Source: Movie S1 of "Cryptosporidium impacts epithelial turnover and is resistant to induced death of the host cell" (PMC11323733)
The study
The authors infect mice with the parasite Cryptosporidium parvum, which lives at the apical, lumen-facing surface of epithelial cells of the small intestine, just under the host cell membrane. They use imaging and molecular assays to study how infection relates to the turnover and death of these cells.

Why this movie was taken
To follow infected cells directly in a living animal. At the peak of infection (8-10 days), an anaesthetised mouse had a loop of ileum opened to expose the luminal surface, with blood supply kept and drugs given to slow gut movement. It was filmed by two-photon microscopy. Green: parasites constitutively expressing mNeon. Blue: nuclei of intestinal epithelial cells, stained with injected Hoechst. Cell borders are not labelled. The mouse strain is not stated for this movie (probably Ifng-/-). Single 3D-rendered view; 9 frames, about 30 s apart on average, printed clock 0:00 to 4:04 (min:s). Grid square 10 µm, as given for the matching figure stills.

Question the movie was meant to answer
What happens to infected epithelial cells and the parasites in them over a few minutes in the living intestine?

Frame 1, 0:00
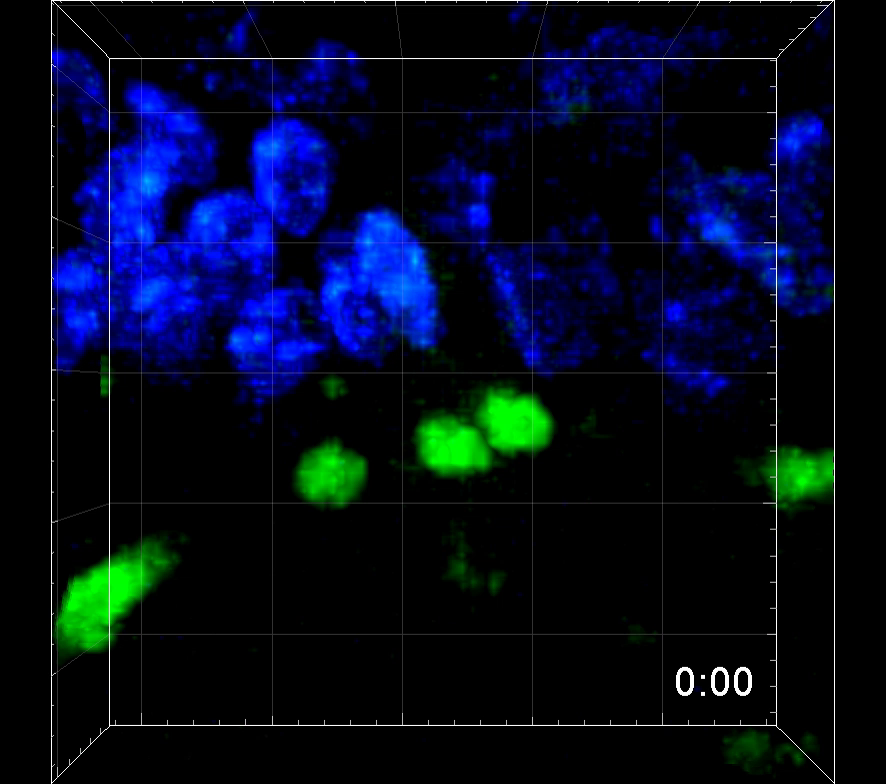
The tissue is the absorptive epithelium of the ileum, a single layer of columnar cells with nuclei toward the base and a brush border facing the lumen. In healthy gut, these cells are born in crypts, migrate up the villus and are shed within days, while neighbours seal the gap. *Cryptosporidium* depends on this short-lived host: it sits inside a vacuole under the apical membrane, outside the host cytoplasm proper, and in culture each asexual round takes about 12.5 hours from invasion to egress (PMC9015140). Early loss of the cell could therefore cut its cycle short. The movie asks whether infected cells stay in place or are lost over minutes.

At this moment the layer looks largely in order. Hoechst-stained nuclei form an uneven band, and mNeon parasites lie several micrometres to its lumenal side, the expected apical position. Most are rounded bodies about 5 µm across, consistent with intracellular stages, and two touch, perhaps sharing a host cell. The longer fluorescent body farther from the nuclei could be several parasites, or material in the lumen. Most well-stained nuclei are oval with textured chromatin. One, partly overlapping a dimmer textured neighbour, already stains clearly more strongly than the rest; denser chromatin or greater dye uptake could explain that, but it is neither shrunken nor fragmented, so I see no definite dying cell yet. Without labelled borders, matching a parasite to its host is a guess: the pair lies about 8 µm from this bright nucleus, and one of the two is only about 4 µm from a dim nucleus on its other side.

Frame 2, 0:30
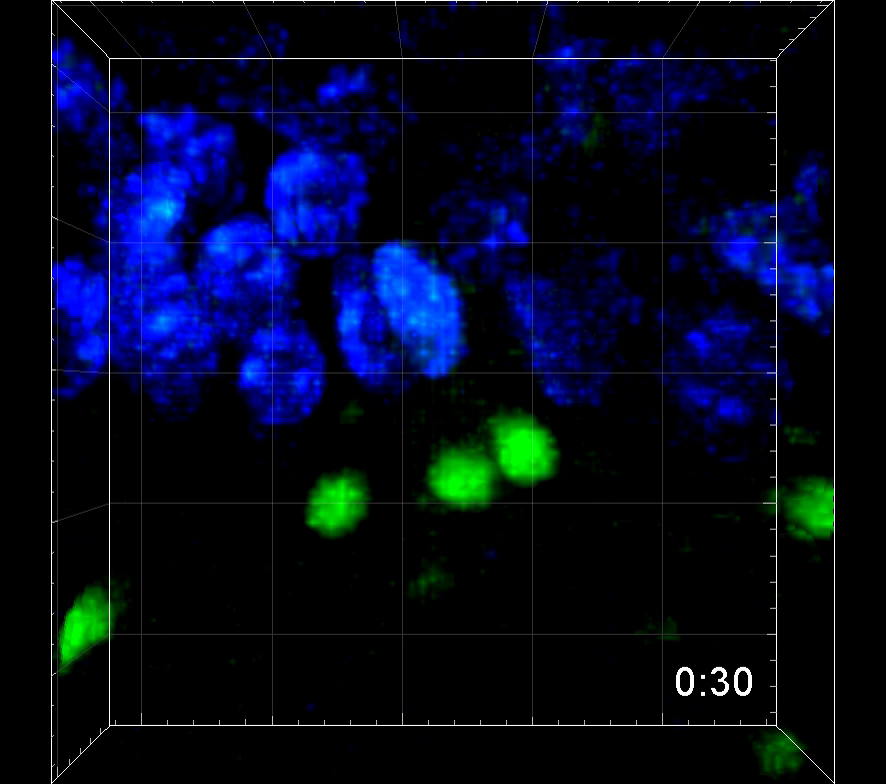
The infected epithelium holds together over these 30 seconds: no host cell leaves the layer and no parasite visibly exits its host. Nuclei and the rounded mNeon parasites shift about 2 µm in the lumenal direction together, keeping nearly the same spacing. Cells being shed would move relative to their neighbours, so this is more likely residual gut motion, breathing or pulse carrying the whole tissue. The shared movement also supports the parasites being anchored in their host cells, with the touching pair still side by side.

The longer mNeon body does not follow this movement and less of it is visible at the edge of the volume. That fits loose lumenal material or a differently moving part of the tissue, but not parasite loss.

The brightly stained nucleus near the pair now stains strongly along more of its lumenal half. It remains a full-sized oval with patchy bright spots, so early chromatin condensation is only a possibility; a change in the imaged plane could look the same.

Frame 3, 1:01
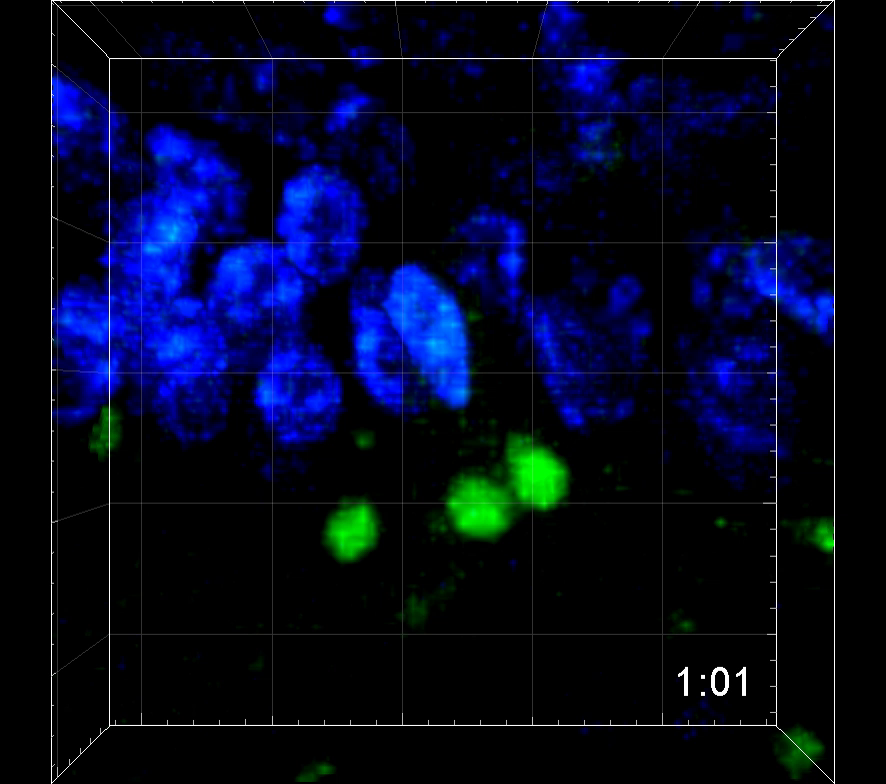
The infected epithelium still keeps its cells. Neighbouring nuclei and the three central mNeon parasites again drift lumenward together by about 2 µm, with their spacing preserved, which supports tissue motion rather than shedding or parasite exit.

The brightly stained nucleus near the touching pair now differs more from its neighbours in shape. Its lumenal end has tapered, and it looks slightly longer and narrower, about 10.5 by 4.5 µm, while adjacent nuclei remain rounder. The taper could mean the cell is being squeezed, as happens early in epithelial extrusion, but this is a guess. The nucleus has not shrunk, broken up or moved against the nuclear band, its strong staining is close to the limit of the display and still has bright patches, and tilt or a shifted optical section could give a similar shape. Whether this cell hosts the pair also remains uncertain: the long axis of the nucleus points between the two parasites, but a dimmer nucleus lies nearer to one of them.

The longer mNeon body is no longer visible, consistent with loose lumenal material or movement out of the volume; its disappearance does not show parasite release.

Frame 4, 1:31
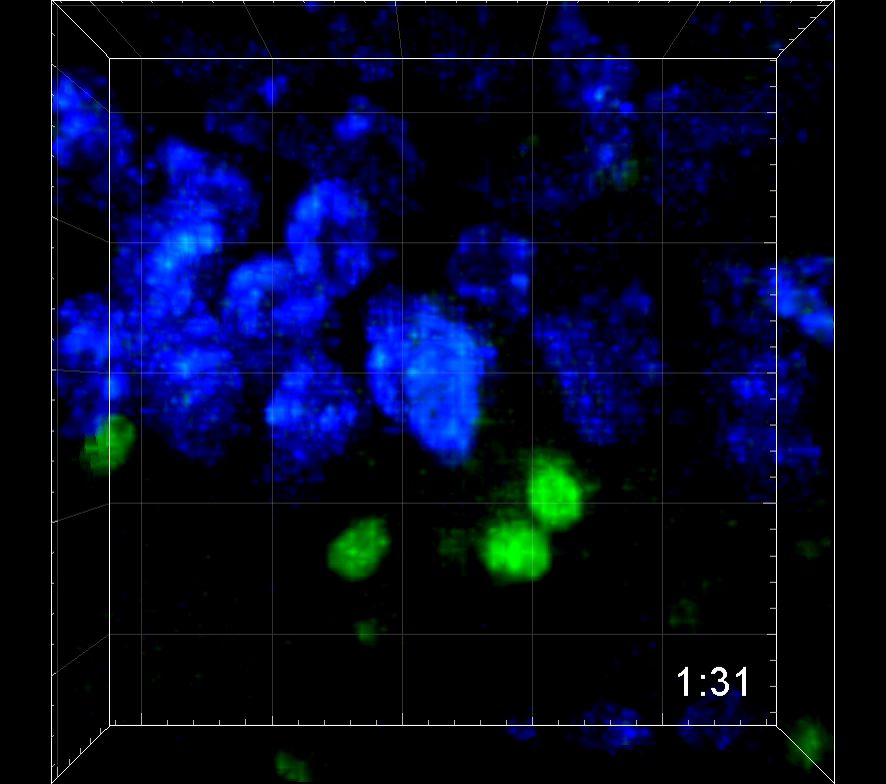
The cell with the bright nucleus has probably begun to leave the epithelium: for the first time, a nucleus moves relative to its neighbours. Surrounding nuclei and the separate parasite drift lumenward by a little over 1 µm, whereas the bright nucleus advances about 3.5 µm, so its lumenal end now projects beyond the adjacent nuclei. One mNeon parasite of the touching pair advances by about 3 µm and slides sideways, while its partner moves with the tissue. That fits this parasite sitting in the same cell, and makes it less certain that the two share a host.

The nucleus also widens, from about 4.5 to 5.5-6 µm, and its brightest chromatin patches become less distinct. Nuclear swelling before lysis could do this; so could rotation or movement during the scan, and it weakens my suggestion of progressive squeezing. A dim mNeon haze appears between the pair and the nucleus, from an altered parasite or from signal out of plane.

In vivo, enterocytes redistribute tight-junction protein about 15 minutes before being shed, and whether neighbours help by contracting is unclear (PMC4441880); no force is visible here. Nuclei of a probable facing epithelium enter the volume across the lumen, so the tissue geometry is changing too. Both parasites remain bright and rounded, and death is not established.

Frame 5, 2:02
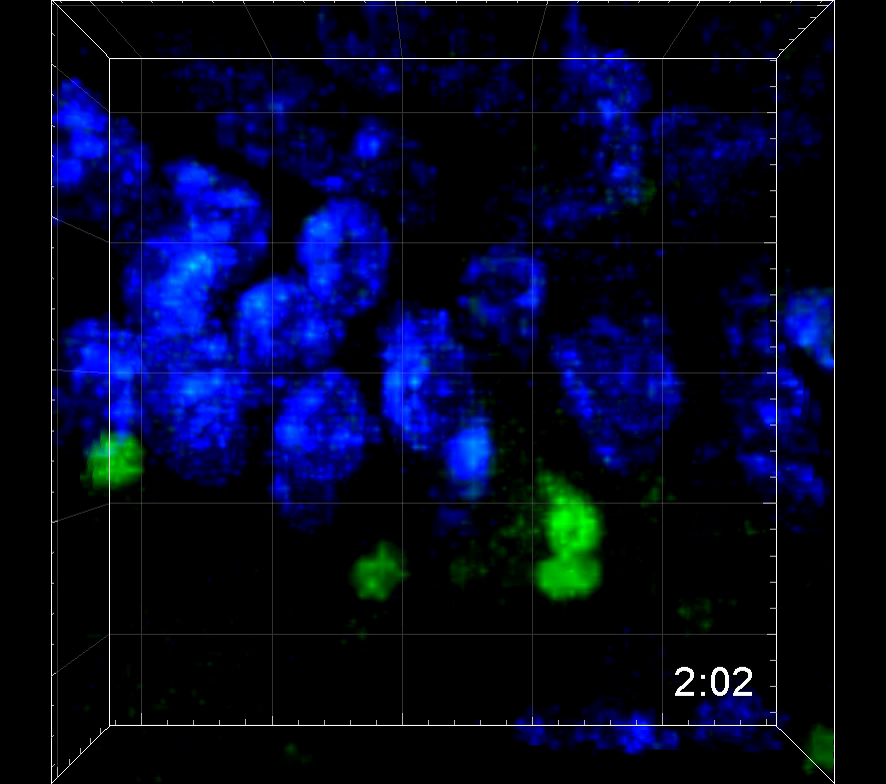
The cell with the bright nucleus appears to undergo abrupt nuclear collapse as it moves toward the lumen. The strongly stained area of its nucleus, over 10 µm long 30 seconds ago, falls by more than four-fifths, leaving a compact body about 5 by 3.5 µm at the former lumenal end. Its tip advances about 2 µm, slightly ahead of the shared 1.5 µm drift. Dim Hoechst material, absent before, lies just lumenal to this remnant and could be nuclear fragments or spilled chromatin. The remnant is hardly brighter than the nucleus was, so condensation alone does not account for the lost signal: nuclear rupture, or exit of most of the nucleus from the imaged volume, must be considered.

The dimmer neighbour that the bright nucleus partly covered is now fully outlined and normal in size. But the separate parasite is smaller and dimmer, another brightens at the edge of the layer, and more facing nuclei appear across the lumen, so some section shift is likely.

The more lumenal parasite of the pair slides sideways by about 2-3 µm relative to the tissue and loses about a third of its visible area, while its partner keeps its size. Its host's apex may be deforming, or the parasite may be leaving the plane. The dim mNeon haze toward the remnant persists; neither parasite has visibly exited.

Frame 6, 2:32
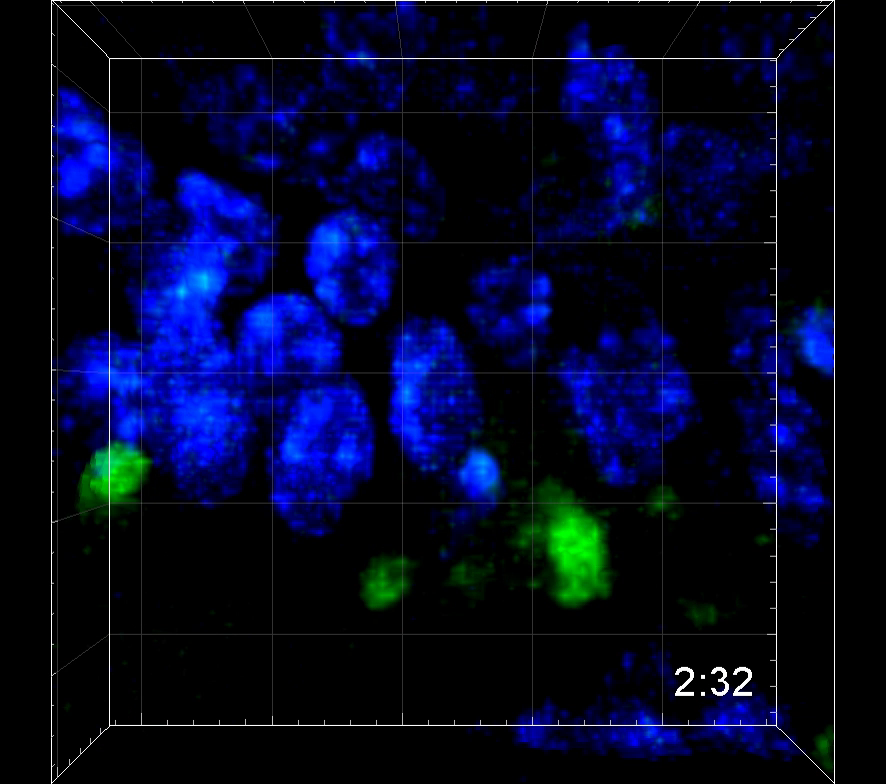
The nucleus does not recover: its Hoechst-stained remnant becomes more compact, shrinking to about 4 by 3 µm, with dim material still trailing on its lumenal side. This fits a dying cell. Pyknosis, the condensation of chromatin into a dense mass, is one reading, but the remnant is no brighter than at 2:02, so lost DNA or lost volume remains possible, and the form of death cannot be told from Hoechst alone. Neighbouring nuclei keep their size and texture, which argues against a section shift severe enough to remove every nucleus, though the separate parasite fades further.

The remnant's movement, about 1.5 µm, now barely exceeds the local tissue drift of about 1-1.5 µm. The cell has therefore not visibly left the layer.

The boundary between the paired mNeon parasites disappears. The more lumenal one, already dim at 2:02, is reduced to a dimmer tail on its partner, giving one body about 7 µm long with a basal fringe. They may overlap along the line of sight as the host's apex deforms, or the lumenal parasite may be leaving the volume or losing its mNeon; fusion need not be involved. No discrete parasite is seen escaping, but these cases cannot be separated.

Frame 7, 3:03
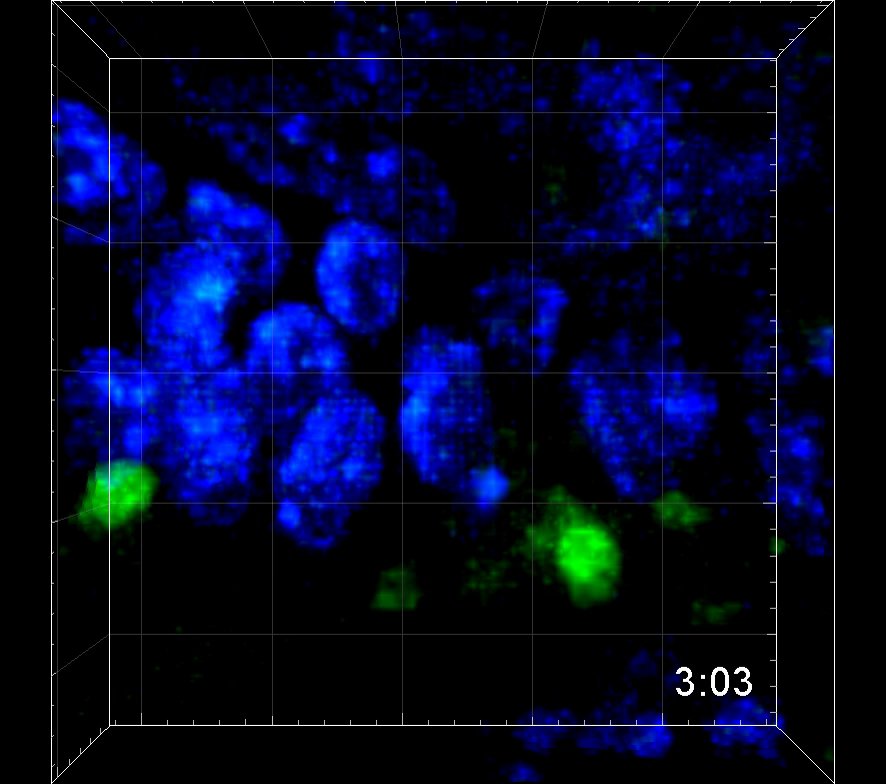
The dying cell's nuclear remnant stays at the lumenal edge of the nuclear band. It is now about 3 µm across and visibly fainter than at 2:32, and moves lumenward by only about 1 µm, the same as its neighbours. Nuclear collapse was therefore fast and has held for a minute, while expulsion has not visibly advanced. Because shedding in vivo can take many minutes (PMC4441880), this need not mean it has stalled, and unlabelled borders hide any squeezing.

The mNeon body beside it is now close to the size of one parasite: its bright part is about 4.5 µm long, the tail left by the lumenal partner has nearly gone, and its lumenal end does not share the tissue drift. The partner has probably left the imaged volume, rotated behind the other or lost signal. The dim basal fringe persists. The body lies 8-9 µm from the remnant, mostly to one side and nearer to another nucleus, so its host remains uncertain.

The separate parasite fades further as others brighten at both sides, and one full-sized nucleus shows only a crescent. Section shift thus matters for both the fading parasites and the fading remnant, and none of this establishes parasite loss.

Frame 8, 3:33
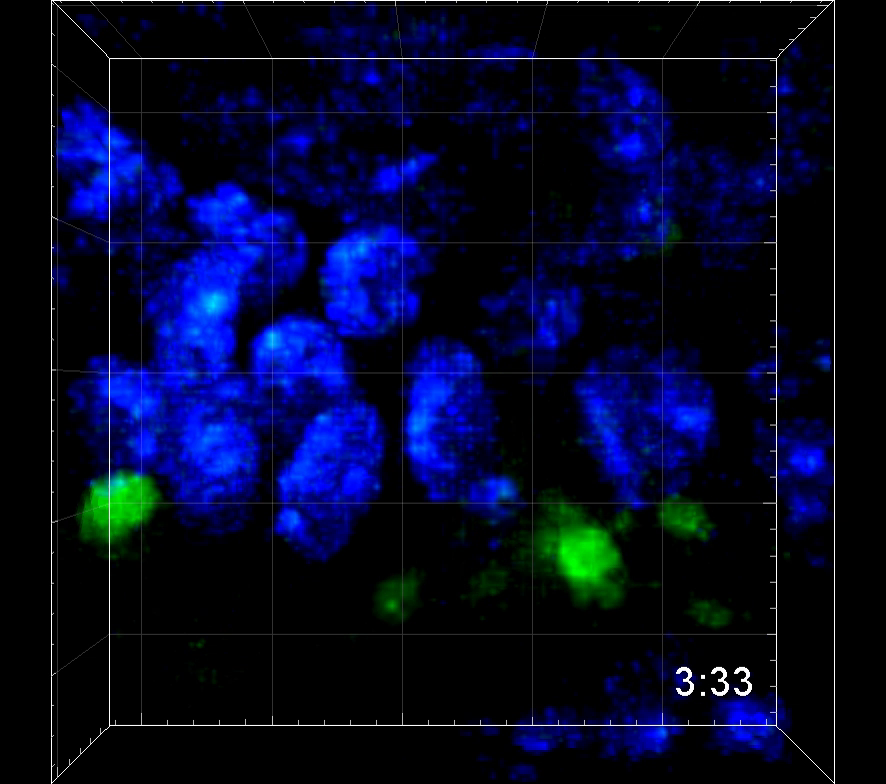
The dying cell still has not visibly left the epithelium, but its nuclear remnant no longer looks like a single compact ball. The Hoechst signal is dimmer again and spread over about 4 by 3 µm, with its brightest point now off to one side. This could be condensed chromatin breaking up or dispersing. However, the remnant may be turning or slipping out of the imaged volume, since several full-sized nuclei also change outline. Its lumenward movement, about 0.5 µm, does not exceed the 0.6-0.9 µm tissue drift.

The remaining parasite-sized mNeon body keeps a bright core, but the core holds position while the nuclei and the other large parasite beside the layer drift lumenward. Its outline is more ragged and its basal fringe persists, perhaps because the host's apex is deforming or the section cuts it differently. A small mNeon body to one side brightens and drifts with the tissue, so it looks like another parasite entering the plane rather than released progeny. Neighbouring nuclei remain full-sized, so nuclear collapse is visible in only this one cell.

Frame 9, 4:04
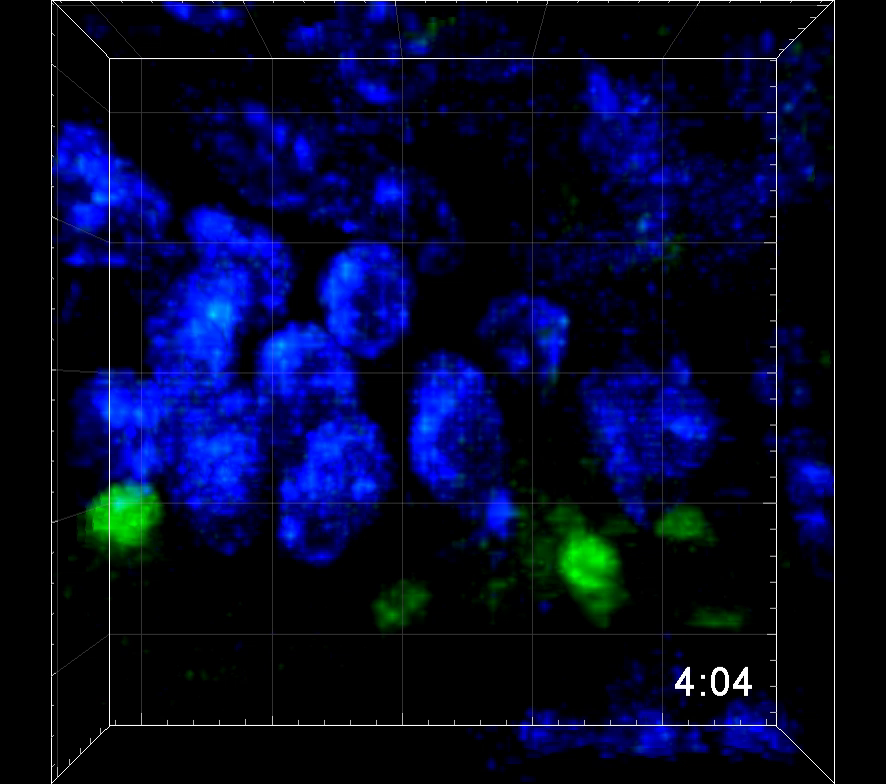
The dying cell's remnant is still at the edge of the epithelium when the movie ends. Its Hoechst signal is compact again, about 2 by 3.5 µm, and brighter than at 3:33 but weaker than at 2:32. That weakens the break-up I suggested, although dim Hoechst material again trails on its lumenal side. Over the last minute the remnant advances about 2 µm, against 1.3-1.9 µm for nearby nuclei, so expulsion has not clearly resumed.

The remaining mNeon body now drifts with the tissue. It tapers toward the lumen and keeps a bright core, but its bright area is about that of one parasite, roughly half the pair's area at 0:00. Its dim basal fringe is now at its widest and spreads almost to the remnant. This could be mNeon leaking from a damaged parasite or parasite material in a deforming host cell, but out-of-plane signal could look similar, and dim signal also increases around other parasites. No discrete progeny are seen leaving.

Overall, one nucleus near parasites advances, widens and then loses most of its stained area within a single 30-second interval, while its neighbours stay full-sized. One of the two nearby parasites also fades from view. That fits death and early extrusion of an infected cell, which could cut the parasite cycle short, but section shift contributes, and neither completed shedding nor parasite death is shown.

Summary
The ileal epithelium is a single layer of short-lived cells, and *C. parvum* grows beneath their lumen-facing membrane. The parasite therefore depends on its host staying in place. During the movie, most nuclei and parasites drift lumenward together, as expected of moving tissue with anchored parasites.

One cell behaves differently. From 0:00 its nucleus stains more strongly than its neighbours', and by 1:01 it tapers toward the lumen. At 1:31 it advances about 3.5 µm, against just over 1 µm for the tissue, and widens. By 2:02 its strongly stained area has fallen by more than four-fifths, leaving a compact remnant at the lumenal edge of the nuclear band with dim Hoechst material beyond it. The remnant fades further, unevenly, and to 4:04 moves little more than the tissue, while nearby nuclei remain full-sized. This fits nuclear collapse in a dying cell that has begun extrusion and is not yet shed.

The nearby parasite pair pivots between 1:01 and 2:02. The more lumenal parasite then dims, and from 3:03 one parasite-sized body remains. A dim mNeon haze on the side facing the nucleus appears at 1:31 and is widest at 4:04.

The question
The movie answers partly. A cell that is probably infected undergoes nuclear collapse and may start to be extruded, while other parasites remain at the epithelial surface. The frames from 1:01 to 2:32 show the key change, and 3:03 to 4:04 show that it persists. One bright mNeon body beside the remnant outlasts the collapse, but the bright area of the pair halves, so the survival of both parasites is not shown; brightness does not prove viability either.

Host identity is unproven: cell borders are unlabelled, the pair lies about 8 µm from the bright nucleus, and a normal-looking dim nucleus lies closer to one parasite. Section shift may explain part of the nuclear and parasite loss, since a separate parasite fades from 0:00, others brighten, and nuclei of a probable facing epithelium enter from 1:31. Two minutes without further advance is short beside the many minutes shedding can take in vivo (PMC4441880). Neither completed shedding nor parasite fate is shown, and one cell cannot give a frequency or show that infection caused the death.

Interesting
1. The nucleus widens from about 4.5 to 5.5-6 µm, and its bright chromatin patches soften, in the frame before it collapses. Swelling before rupture would point to a lytic death rather than simple pyknosis. Confidence is low, since rotation or movement during the scan could also broaden it. Faster stacks with a histone label and a caspase reporter could test it.

2. The nucleus loses most of its visible area between 1:31 and 2:02 with little rise in Hoechst brightness, and dim Hoechst material appears on its lumenal side. Compaction alone should concentrate the DNA, so nuclear rupture, DNA loss or exit from the volume may contribute. Gasdermin D, a pore former that can drive lytic death, is needed for early control of a related mouse *Cryptosporidium* (PMC7812745), but nothing here reports it. Confidence is moderate for the change and low for the cause. Integrated Hoechst signal through a deeper stack, with a membrane-permeability dye, could separate these.

3. The mNeon haze appears as the nucleus advances, before its collapse, and one of the two parasites then dims. The host's apex may be deforming, mNeon may be leaking from a damaged parasite, or one parasite may be leaving the plane. Confidence is low. Labelled host and vacuole membranes, followed by electron microscopy of the same cell, could decide.

